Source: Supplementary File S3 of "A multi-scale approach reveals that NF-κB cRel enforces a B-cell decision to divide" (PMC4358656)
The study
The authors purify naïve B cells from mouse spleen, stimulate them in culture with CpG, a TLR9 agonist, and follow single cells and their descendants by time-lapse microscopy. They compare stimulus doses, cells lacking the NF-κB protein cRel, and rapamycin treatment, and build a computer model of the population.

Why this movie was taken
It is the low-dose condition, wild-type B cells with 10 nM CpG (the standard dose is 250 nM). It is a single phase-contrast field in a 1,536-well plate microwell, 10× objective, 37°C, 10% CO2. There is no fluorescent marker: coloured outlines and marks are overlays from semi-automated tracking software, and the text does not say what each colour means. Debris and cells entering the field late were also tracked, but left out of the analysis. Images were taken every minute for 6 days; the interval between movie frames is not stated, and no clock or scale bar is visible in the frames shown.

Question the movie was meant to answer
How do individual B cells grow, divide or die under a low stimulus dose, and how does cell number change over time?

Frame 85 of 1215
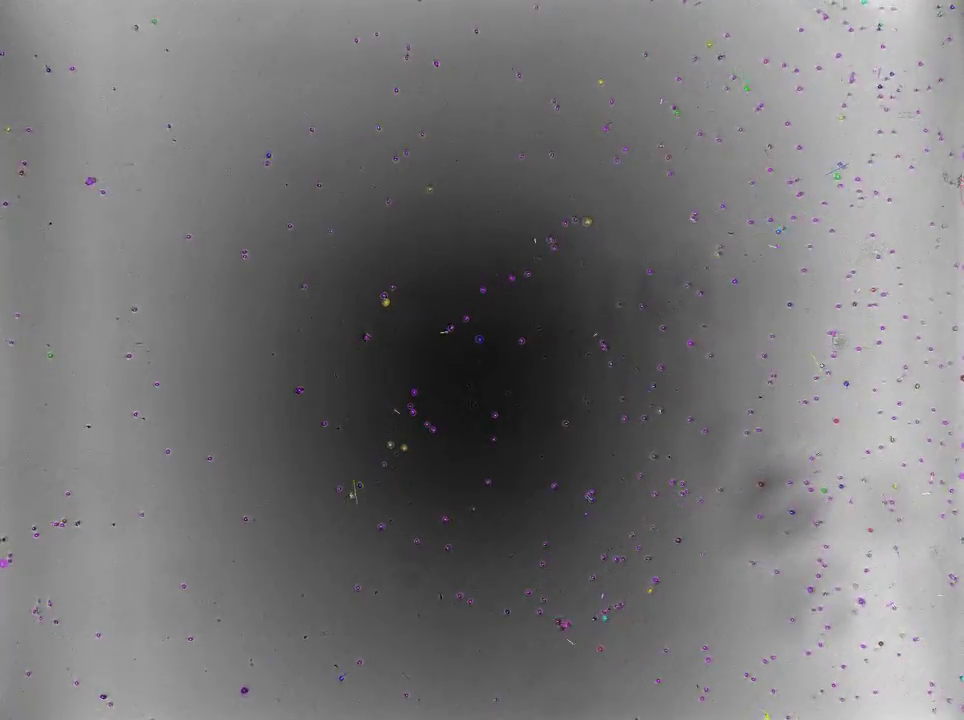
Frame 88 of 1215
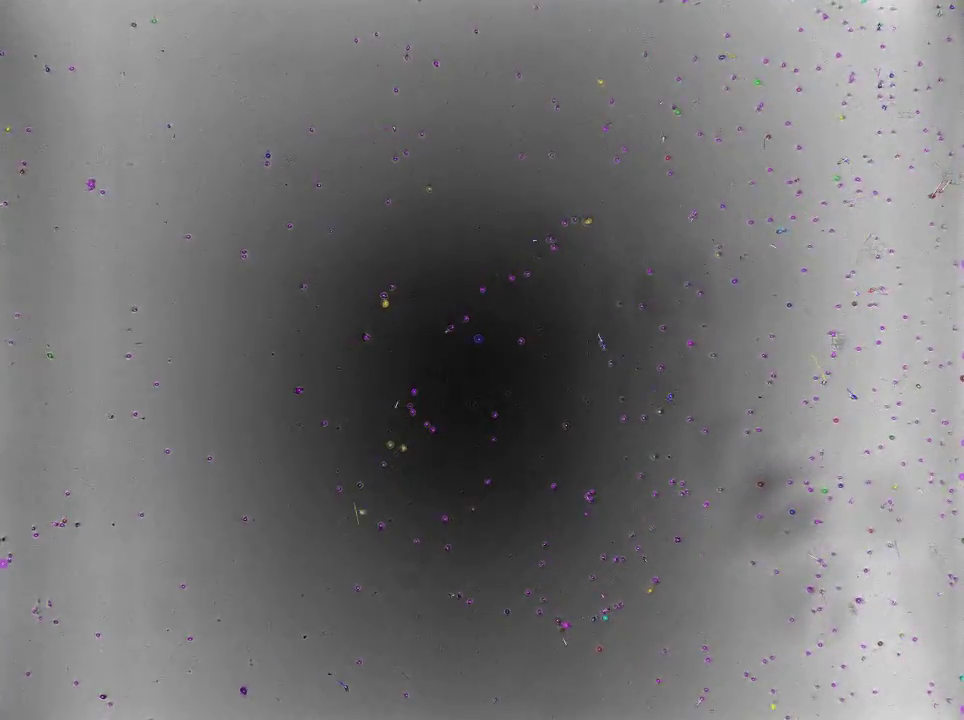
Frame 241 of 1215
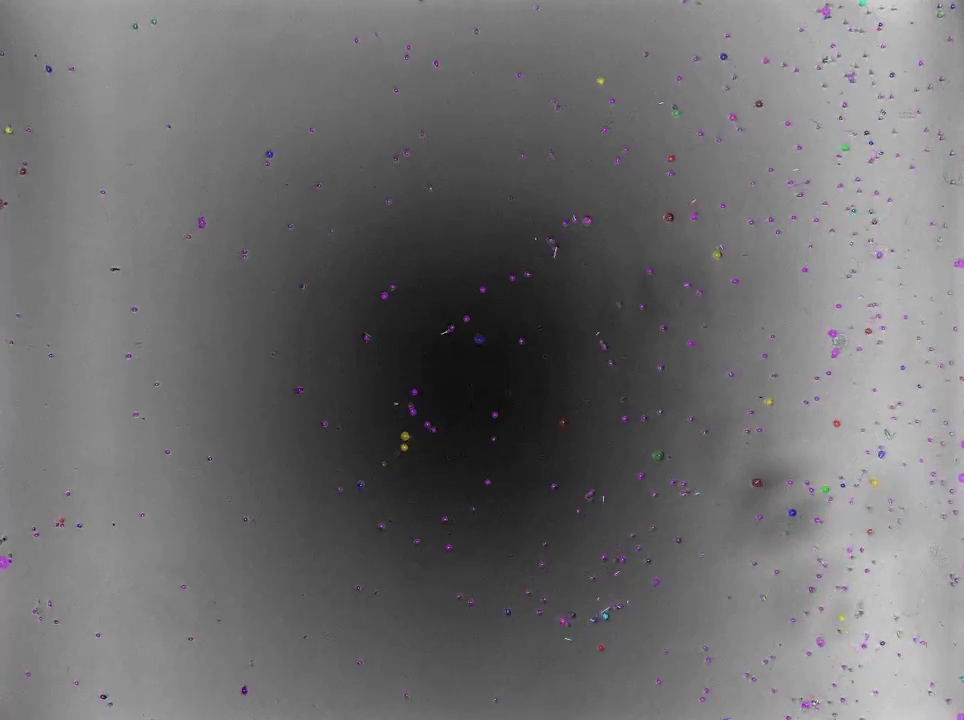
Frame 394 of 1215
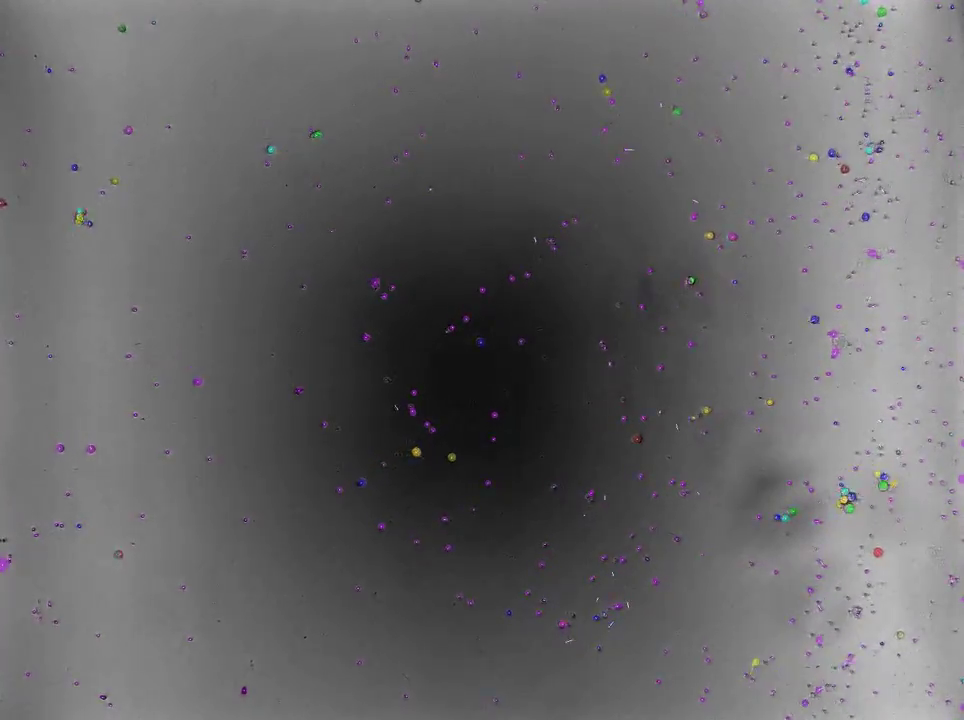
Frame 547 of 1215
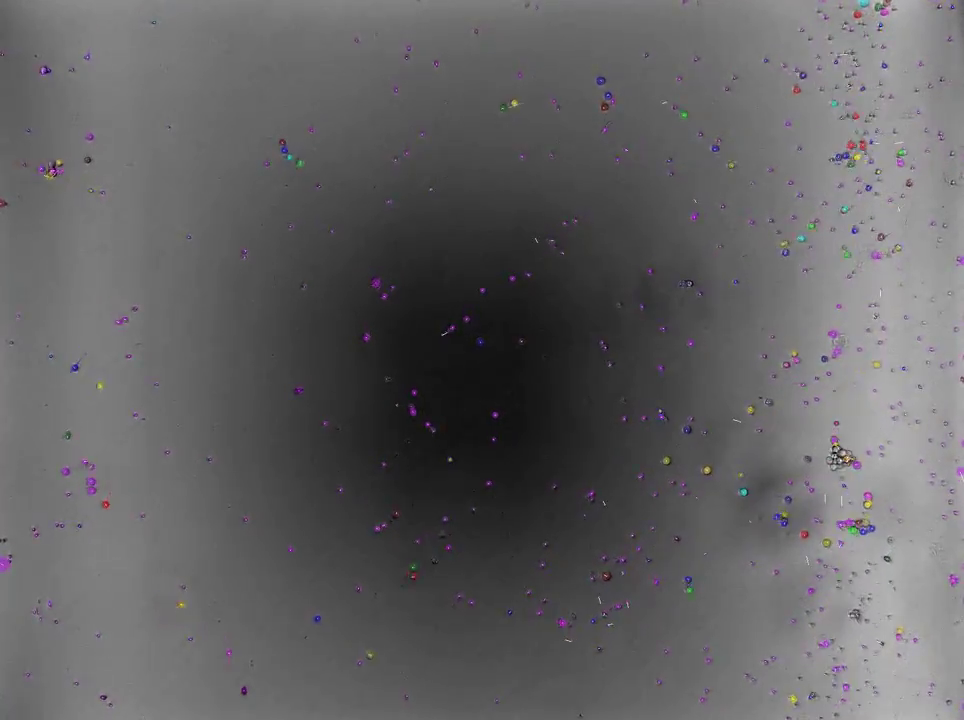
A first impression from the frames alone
Two neighbouring enlarged cells take opposite fates at nearly the same time. Seen: both cells enlarge together and touch at frame 241, then separate and stay large for about a day. At about 54 h (assuming even frame spacing) one has crawled off and divides, while the other stays and collapses to a small body at 54-56 h without dividing. Inference: growth does not lock out death, and the decision to die may be taken at the point when a cell would otherwise enter division. From other work, activated B cells that grow are usually protected and go on to divide, so this is an exception. Caveat: the wanderer lies close to a third enlarged cell that also gives way to two at about that time, so identity needs raw tracking.

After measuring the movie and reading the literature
One enlarged cell divides, its enlarged neighbour dies
Two neighbouring immune cells both swelled after activation and met opposite ends within hours, one dividing and one apparently dying, which is a single example of grow-then-die cells that the paper already counts; whether the second cell was doomed early or late cannot be settled from this one pair.

What could not be tested comes first. The movie has no death or cell-cycle marker, only one such pair was examined, and the quantitative static-cell control failed. Death is therefore inferred from shape, and cause is untested.

Two founder B cells lie left of the well centre. They are separate small cells in frame 1. Both enlarge, touch for about four hours around frames 214-247, and part. Their tracking colours, orange and greenish, carry identity through the contact and a later close pass. The orange cell crosses the well and becomes two bodies between frames 457 and 460, about 54 h, and both can be followed afterwards. The greenish cell stays put and shrinks over frames 458-480 to less than half its size, with no second body, and stays small for over 100 frames. The third enlarged cell that worried the first reader is a different founder dividing well to the left at frames 451-454. The opposite fates in this one pair are real as far as phase contrast shows.

The two cells did not enlarge in step: the doomed one grew first. Its brightness area stops rising at about 24 h, and both area measures fall from about 46 h, some eight hours before collapse. That argues against a choice made only when division was due, but does not exclude it. The overlay area shows no plateau at 24 h, the dividing cell also dipped from 82 to 75 px before dividing, and 7 of 30 automatically found, uncurated division-like events had no net growth in their last 5-7 h. A stall is thus not a sign of death by itself.

In the standard-dose movie one founder was cleanly measured to grow from 48 to about 100 px and collapse at about 20-28 h. A second was contaminated by a neighbour. Examples in the cRel-deficient movie were judged by eye only. I give no rates.

The paper already counts such cells: about 24% of growing founders die at 10 nM against 12% at 250 nM, and about 14% of dying founders at 10 nM had grown. That growth does not absolutely prevent death is in the source. The nearest other paper opened, a B-cell tracking study (PMC3880260), predicts fate from area gradient and notes dying cells that grow and then stop. What remains is the size course of a single pair: an illustration of a reported class, with a weak lead about abortive growth.

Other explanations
1. Fate chosen at the point of division (the reader's inference). For: collapse begins within about an hour of the neighbour's division; 7 of 30 division-like events also lack late growth, so the stayer's plateau could be an ordinary pre-division state. Against: both area measures fall from about frame 385, 8 h earlier; the S2 founder collapsed at about 20-28 h, before most first divisions. Not excluded: about 20%.
2. Track swap or daughter. For: contact at 214-247 and close pass at 397-403. Against: distinct hue and size before and after; body in place from 388 to 520; no second body. About 4%.
3. Focus loss or lost contour. For: overlay fades; quantitative control failed. Against: brightness area stays low for over 100 frames while neighbours look unchanged. About 4%.
4. Shrinkage to a quiescent living cell. For: no death marker; a body remains. Against: immobile and smaller than at the start (25 versus 46 px). About 8%.
5. Contact between the pair sets opposite fates. For: about 4 h of touching. Against: the stayer had already enlarged before contact. Untested otherwise; under 3%.

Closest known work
PMC4358656 (source, opened): same cells; reports and plots growing founders that die at this dose. It does not show this pair or separate the size history of dying growers in what I read.
PMC3880260 (nearest other paper, opened): 44 B-cell founders and 631 progeny. Area gradient predicts division or death ahead of the event; dying cells tend to shrink; some 'showed some growth followed by a period of zero growth'. Differs in GFP-based segmentation and pooling over generations.
PMC12139899 (opened): repeats that growing cells are protected from death and analyses exponential growers; no grow-then-die case in the passages read.
PMC6139340 (search result only; not opened): sibling B-cell fates under CD40 stimulation.
Left as new: only the individual size course of this one pair; no new principle.

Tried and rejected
Nearest-neighbour tracking swapped the pair at the close pass; replaced by two-target assignment plus hue. An automatic search for large-to-small tracks recovers the focal cell, but many hits are divisions, merges, edge or frame-25 artefacts, so it only nominated cells for viewing and gives no rates. A comparison with division-like events (medians 1.40 and 1.24, n=15 each, uncurated, merges inflate some ratios) does not separate stalled from dividing cells: 7 of 30 have ratio 1.00 or less. Static-cell control failed twice. Three main-movie cells (599,648; 671,158; 836,422) rise only to about 60-70 px and were not counted. (770,402) was first taken as a second founder example, but its track starts at frame 145 at 90 px, so its growth and founder status are not shown. (727,449) in S2 has peak areas that include a neighbour.

